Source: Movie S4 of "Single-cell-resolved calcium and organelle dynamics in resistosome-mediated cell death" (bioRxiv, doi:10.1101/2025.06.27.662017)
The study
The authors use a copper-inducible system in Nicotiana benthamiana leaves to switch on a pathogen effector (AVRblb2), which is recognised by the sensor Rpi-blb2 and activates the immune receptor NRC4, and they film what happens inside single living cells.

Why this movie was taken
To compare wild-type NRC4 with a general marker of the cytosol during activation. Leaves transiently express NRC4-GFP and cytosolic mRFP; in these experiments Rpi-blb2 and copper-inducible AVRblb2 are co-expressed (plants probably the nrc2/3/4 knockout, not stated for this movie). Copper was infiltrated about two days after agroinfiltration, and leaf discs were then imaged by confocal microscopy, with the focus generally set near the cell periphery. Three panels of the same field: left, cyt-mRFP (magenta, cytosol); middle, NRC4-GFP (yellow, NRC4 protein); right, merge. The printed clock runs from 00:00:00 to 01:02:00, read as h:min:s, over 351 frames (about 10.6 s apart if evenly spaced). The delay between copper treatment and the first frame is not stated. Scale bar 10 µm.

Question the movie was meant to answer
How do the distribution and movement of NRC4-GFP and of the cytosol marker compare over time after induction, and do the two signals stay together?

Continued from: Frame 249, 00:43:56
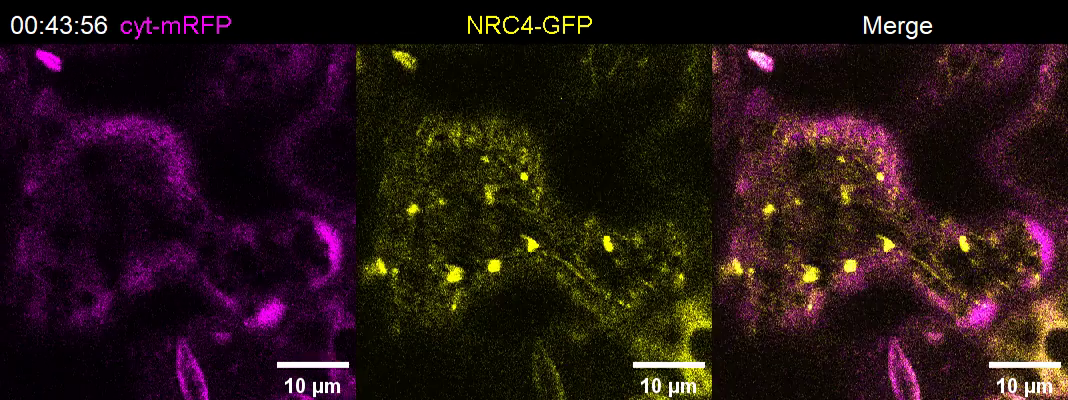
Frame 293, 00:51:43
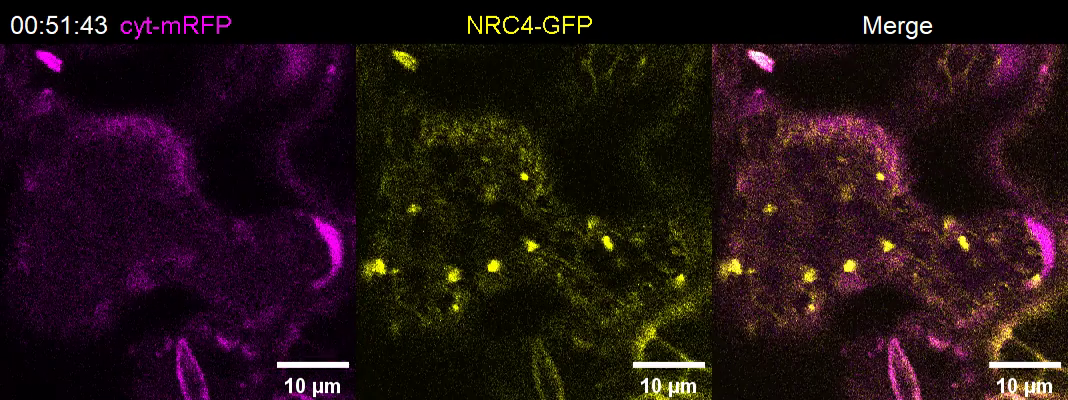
The pavement cell has probably lost the barrier between cytosol and vacuole, a late step in hypersensitive death. The vacuole is darkest to cytosolic mRFP at about 46:30 to 47:30. A faint haze is rising inside it from about 48:20, climbs steeply between 50:00 and 51:00, and at 51:43 fills the cell body and lobe evenly, stopping at the cell outline. The blurred NRC4 clusters at 50:29 indicate a deeper focus, so cortical cytosol alone explains the haze poorly. A slow leak followed by tonoplast rupture fits better, although no tonoplast marker is present. The haze also supports one continuous cell.

A dense mRFP body on the lobe's lower margin stays bright until about 50:10, whatever the focus, and disperses within about 90 s as the haze climbs fastest. It was probably a pocket of cytosol, or a nucleus, emptying into the opened interior, rather than something drifting out of focus.

NRC4 clusters keep their places as mRFP spreads, and NRC4 shows no matching rise in the interior, so the clusters are anchored and not dissolved in cytosol. The retained outline and mRFP suggest the plasma membrane still holds. The mRFP crescent at the lobe tip outlasts the dense body; it could be a nucleus or a separate pocket of cytosol.

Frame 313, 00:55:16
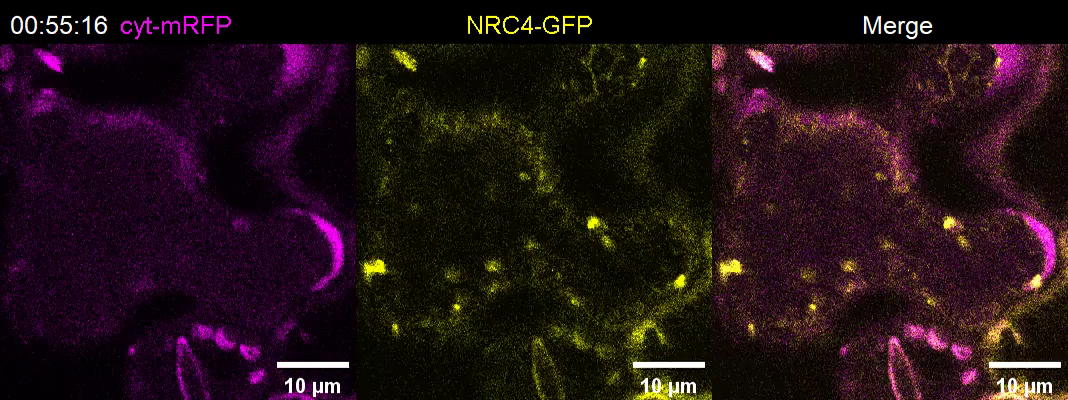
The pavement cell remains in its late, probably post-rupture state, with cytosolic mRFP still spread evenly through the cell body and lobe. At 55:16 most NRC4 clusters blur and the lobe-tip crescent sharpens, so the focus is deeper. The haze persists there where a dark vacuole was expected, which strengthens the case for tonoplast failure. It still ends at the cell outline, so no large plasma-membrane breach is evident.

NRC4 shows little matching interior haze at that depth. Its soluble pool may be depleted or retained at the cortex, but acidic vacuolar sap would quench GFP more than mRFP. The clusters keep their places, and the lines into the lobe return in place by 53:30 and fade as the focus deepens, supporting a fixed cortical scaffold.

The crescent dims in cortical views and lacks matching NRC4. A flattened nucleus pressed against the wall would fit, though dense cytoplasm poor in NRC4 remains possible.

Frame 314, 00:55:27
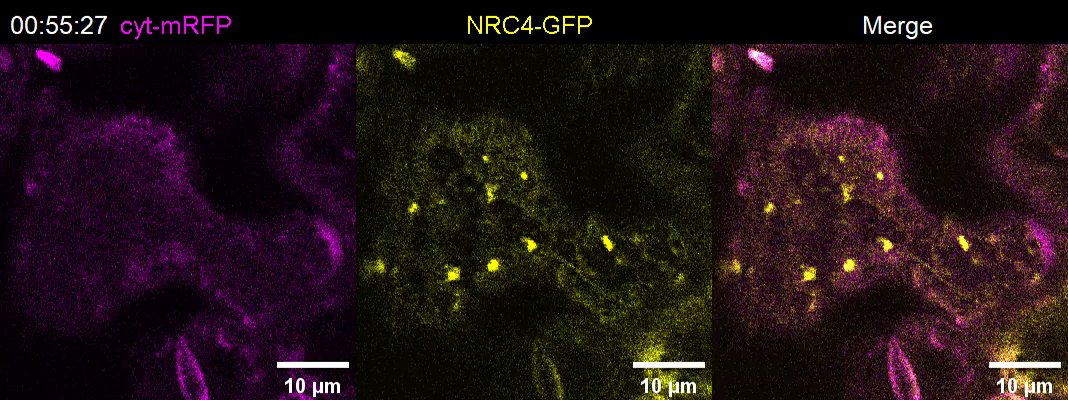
The pavement cell has not taken a new step in these 11 s; the focus has moved back toward its cortex, so the two views sample different depths of a nearly static cell. NRC4 clusters across the cell body sharpen in their previous places, while those seen deeper at the far margin, the neck edge and the lobe tip fade. Because the deeper clusters hugged the cell outline, NRC4 assemblies probably line the periphery in three dimensions, which fits plasma membrane or cortical attachment better than release into the interior.

Diffuse NRC4 also reappears as a thin layer around rounded dark gaps, perhaps organelles. This favours a residual cortical pool over complete depletion, although GFP quenching in vacuolar sap remains possible. Cytosolic mRFP is even at both depths and still stops at the cell outline, consistent with tonoplast failure inside a largely intact plasma membrane.

The NRC4 lines into the lobe return, but one partly carries mRFP near the neck's lower edge, so some may be membrane folds or trapped cytosol.

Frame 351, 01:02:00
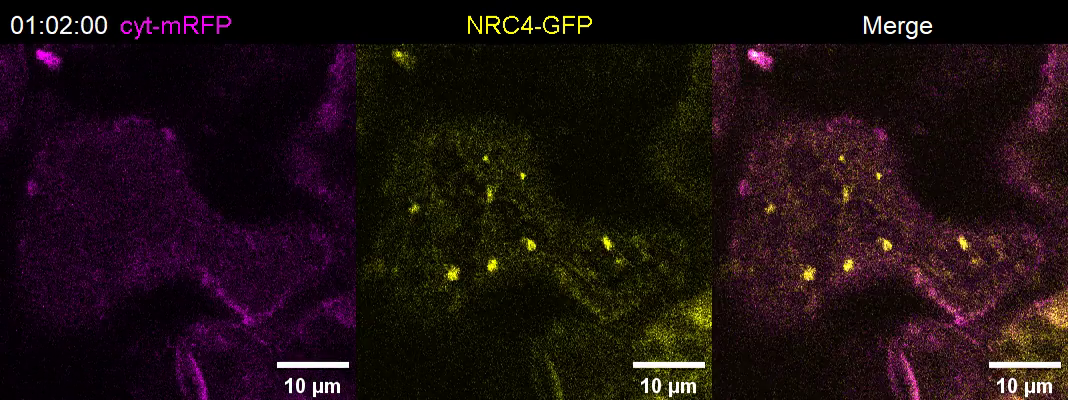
The pavement cell ends the movie as a nearly static, probably dying cell in which NRC4 and soluble cytosol have clearly parted. NRC4 dims from 58:49 to 01:00:56 and brightens again with its main clusters in the same places, while the mRFP haze in the cell barely changes. Clusters in a thin layer should fade with a focus excursion and a haze filling the depth should not, so dissolving and reforming clusters are an unlikely explanation. Such fixity fits anchored assemblies, probably resistosome-containing, though GFP cannot show oligomeric state. Some NRC4 stays diffuse around dark gaps.

Cytosolic mRFP stays at a steady level within the outline, so the plasma membrane probably still holds back proteins despite presumed tonoplast failure; smaller leaks cannot be excluded. In lace-plant cell death, collapse of the plasma membrane follows tonoplast rupture by about 20 minutes (PMC3466136); this movie ends about 11 minutes after the steep rise of the haze, perhaps too early to see it.

In these shallow views mRFP also marks a beaded rim along the lobe's lower edge. Its beads lie where the NRC4-rich beads lay from the start of the movie, and faint NRC4 still matches them. Residual cytosol trapped at a fixed cortical or wall-attached structure would fit.

The lobe-tip crescent has faded by 57:34, briefly brightens and leaves only a thin rim at 01:02:00. The deep NRC4 clusters at the tip and far margin fade over the same period, so a shallower focus probably explains this better than loss of the crescent.

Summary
Rpi-blb2 recognises AVRblb2 and signals to the helper NRC4, which in other work forms membrane-associated resistosomes that drive calcium influx and cell death. From 00:00 to about 30:30 the central pavement cell streams, rebuilding cytosolic strands around its vacuole within tens of seconds. Most NRC4 follows this cytosol, although a beaded NRC4-rich lobe edge is present from the start. Streaming slows from about 30:45 and stops between 32:14 and 32:35. NRC4 then leaves the cytosol: a first fixed spot appears at about 32:25, most large clusters grow between 33:40 and 35:00, and a thin line into the lobe shows from about 35:15. Between 38 and 44 minutes soluble cytosol thins in the cell body, while a dense mRFP crescent builds at the lobe tip. Cytosolic mRFP starts to enter the dark interior at about 48:20, rises steeply between 50:00 and 51:00 and levels off by about 52:00, probably because the tonoplast fails. The haze stays within the cell outline at a steady level to 01:02:00, so the plasma membrane probably still retains proteins. Repeated focus shifts limit any reading of brightness or puncta number, and calcium was not measured.

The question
NRC4 and cytosolic mRFP do not stay together. Until about 32:00 their patterns in the cell body match well (correlation mostly 0.6 to 0.9), and both are mobile. Within about two minutes this falls to about 0.4, as NRC4 gathers into fixed puncta that mostly lack matching mRFP. Afterwards the main clusters keep their places to the end, while mRFP first lies still in rims and dense patches, then spreads evenly without them. The movie therefore answers the questions of distribution and of movement clearly for this one cell. The upper neighbour also gains fixed NRC4 spots and lines, whereas the lower neighbour, with diffuse NRC4, is still streaming, so cells switch at different times. The movie cannot establish membrane identity, oligomeric state or timing relative to copper treatment.

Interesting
1. Streaming stops just before most NRC4 clusters grow and about 16 minutes before the first mRFP haze, so it is not a result of vacuole rupture. In the companion movie of NRC4-AAA, probably the triple-alanine mutant with reduced cell-death activity (PMC6944444), puncta form while mRFP strands keep rearranging, so clustering alone does not stop streaming. Calcium influx through active resistosomes could inhibit myosin or disrupt actin. The order is fairly secure in this cell, the cause is not. Imaging actin, a calcium reporter and NRC4 together in both genotypes would test it.

2. NRC4 lines run from the neck into the lobe and recur in place. Similar lines form in the companion wild-type NRC4 movie but are not evident in the NRC4-AAA one, so they may need a functional receptor. They may follow cytoskeleton, ER–plasma membrane contacts or membrane folds. I am fairly confident that they persist, but not of their identity. Markers for each structure, z-stacks and actin or microtubule inhibitors would separate these.

3. The lobe edge has beaded NRC4 before widespread clustering, and the mRFP beads seen at the end lie in the same positions. A local membrane domain or wall-attached fold that later traps cytosol would explain both. The shared position is secure; the identity is not, since wall autofluorescence could contribute. Plasma-membrane dye, uninduced and GFP-free controls, and mosaic expression would help.

